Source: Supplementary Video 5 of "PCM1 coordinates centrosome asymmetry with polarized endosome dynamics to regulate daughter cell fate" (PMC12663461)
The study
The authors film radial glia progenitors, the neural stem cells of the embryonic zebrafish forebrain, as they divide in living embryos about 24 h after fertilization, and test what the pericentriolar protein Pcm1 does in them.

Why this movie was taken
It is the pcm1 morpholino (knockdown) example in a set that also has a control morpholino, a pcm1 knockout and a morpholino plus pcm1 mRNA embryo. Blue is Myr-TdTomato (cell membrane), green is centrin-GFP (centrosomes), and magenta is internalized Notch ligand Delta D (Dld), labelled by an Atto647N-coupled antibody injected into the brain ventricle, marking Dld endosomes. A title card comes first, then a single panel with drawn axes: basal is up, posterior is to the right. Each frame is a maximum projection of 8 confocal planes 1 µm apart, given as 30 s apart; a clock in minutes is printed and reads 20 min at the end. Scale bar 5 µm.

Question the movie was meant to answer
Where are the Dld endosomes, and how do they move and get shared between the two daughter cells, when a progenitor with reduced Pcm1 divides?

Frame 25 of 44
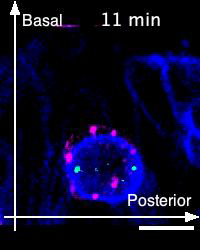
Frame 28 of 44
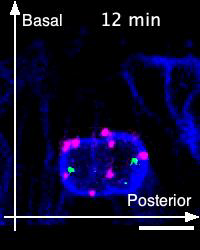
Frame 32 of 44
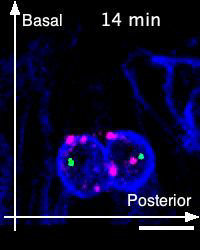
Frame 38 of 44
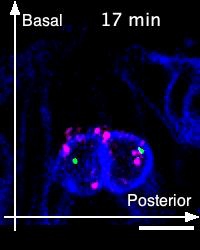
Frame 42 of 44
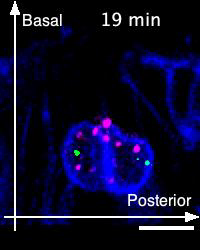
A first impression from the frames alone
Two Dld endosomes reach the posterior centrosome one after the other, late in cytokinesis. Frames show one interior endosome leaving the equatorial region (frames 28-29) and closing on the posterior centrosome by frames 31-32. A second spot appears beside it at frame 34, as the bright cleavage-plane endosome shrinks. No comparable approach is seen in the anterior daughter. Inference: this could be two-step sorting, with holding at the central spindle followed by staggered minus-end-directed transport into one daughter. It would show that directed transport persists with low Pcm1, so Pcm1 may bias timing or direction rather than enable movement. Depth motion could mimic the second arrival.

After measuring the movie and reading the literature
Two Notch-ligand endosomes gather near one centrosome
In one dividing fish brain stem cell with reduced Pcm1, one bright Notch-ligand vesicle drifts to the rear centrosome and a second bright spot appears beside it about 1.5 minutes later, but the film cannot show where the second came from, what moved either one, or that this is a two-step sorting programme.

What is missing comes first. The claim of staged transport needs 3D tracks, a microtubule marker, a motor test and many cells. None is available, and my own chance test had too little power to decide. The evidence is one morphant cell.

In that cell, a bright interior Dld spot leaves the equator at frame 28 and closes on the posterior centrosome, from 2.56 to 0.65 um in projection over 90 s. It stays within 0.85 um through frame 38. The poles move apart by only about 0.6 um over frames 28-32, so spindle elongation alone does not explain it. This part of the observation is real.

A second bright spot is beside it from frame 34. Local signal rises, so it is not just the first spot splitting. A blur between the cleavage-plane spot and the new position at frames 33-34, while the cleavage-plane spot dims, favours transfer. But that spot dims for three more frames after the arrival, and each frame collapses the cell's full depth. Arrival from another plane stays open.

The contrast between daughters is one of dwell only. After furrowing, a bright spot lies within 1 um in 8 of 16 posterior frames and 1 of 16 anterior frames; counting dim spots, 9 and 5. Earlier, both centrosomes are visited, including a five-frame posterior run at frames 11-15, and frames 27-28 precede the supposed first arrival.

The dwell is seen in 0 of 3 comparison cells. The control's posterior centrosome has no bright neighbour in 23 frames; the rescue cell's closer visits are mostly anterior. One cell per condition cannot separate a Pcm1 effect from individual variation. Total Dld in the morphant ends anterior-heavy, index -0.06 to -0.45, matching the paper's lost posterior bias. The pair is not the net outcome.

The proposed meaning, Pcm1 steering rather than enabling movement, is the source's own conclusion. Fig. 2a appears to show this cell with spots beside the posterior centrosome, and Fig. 2b has about 30% of morphants posterior-biased. I read only the legend of Supplementary Fig. 3 and did not view Fig. 1h. Hold-and-depart at the central spindle is published for Sara endosomes in fly and zebrafish, with plus-end motility in the latter, so 'minus-end-directed' cannot be assumed. Late clustering of Rab11 endosomes at the older centrosome is known.

Verdict: a small, real event of a known kind. All that remains is the dwell of Dld beside one centrosome in one Pcm1-reduced cell, whose cause is untested. Low priority.

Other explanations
These overlap and do not sum to one. 1. B comes from another depth: about 35%. For: 8-plane projection of a 6-7 um cell, B is at full brightness within one frame, C fades on after B is there. Against: the blur at frames 33-34. 2. Chance closeness in a small daughter with 2-6 bright spots: about 25%, not excluded. For: earlier visits to both centrosomes. Against: 8-frame run on one side against 1 on the other. 3. Passive carriage by the reforming nucleus or shape change: about 20% for A. Pole separation grows only 5.84 to 6.40 um over frames 28-32, too little alone; no chromatin marker to test the rest. 4. A splits into A and B: about 5%. A reads 88, 75, 84 at frames 32-34 while B adds 63. 5. True staged minus-end sorting into one daughter: about 7%.

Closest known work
Nearest: PMC12663461 (opened; source): same cells, same Dld, same movie; central zone then posterior movement, motility kept without Pcm1. Left over: only the dwell of Dld spots beside a centrosome in 1 cell. PMC5467175 (opened; fly SOP): Sara endosomes held at the central spindle about 98 s, then depart into one daughter; same two-step logic, other organism and marker. PMC11006876 (opened; zebrafish spinal cord precursors, 24 hpf): recruitment then progressive departure, residence about 205 s, nearly complete at furrow onset, plus-end motility; earlier than here and opposite to the 'minus-end' guess. PMC8933627 (opened): more Rab11 endosome area at the older centrosome in pre-abscission cells; different cargo, no Pcm1 loss. PMC13475681 (abstract only): recycling endosomes favour one centrosome in dividing neuroblastoma cells. The source's ref. 12 on Dld endosomes was not found in the open collection and not read.

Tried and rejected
Rotation null for closeness: uninformative, its positive control also failed. Fission of A as source of B: signal argues against. 'No anterior approach': wrong as stated. A as first arrival: wrong, earlier visits. Pole separation as sole cause: too small. Repeated frames: none. Needed but impossible from these files: 3D tracks, microtubule or chromatin marker, dynein inhibition, counts over many divisions. A guessed PMC id for the 2021 paper was not in the collection.

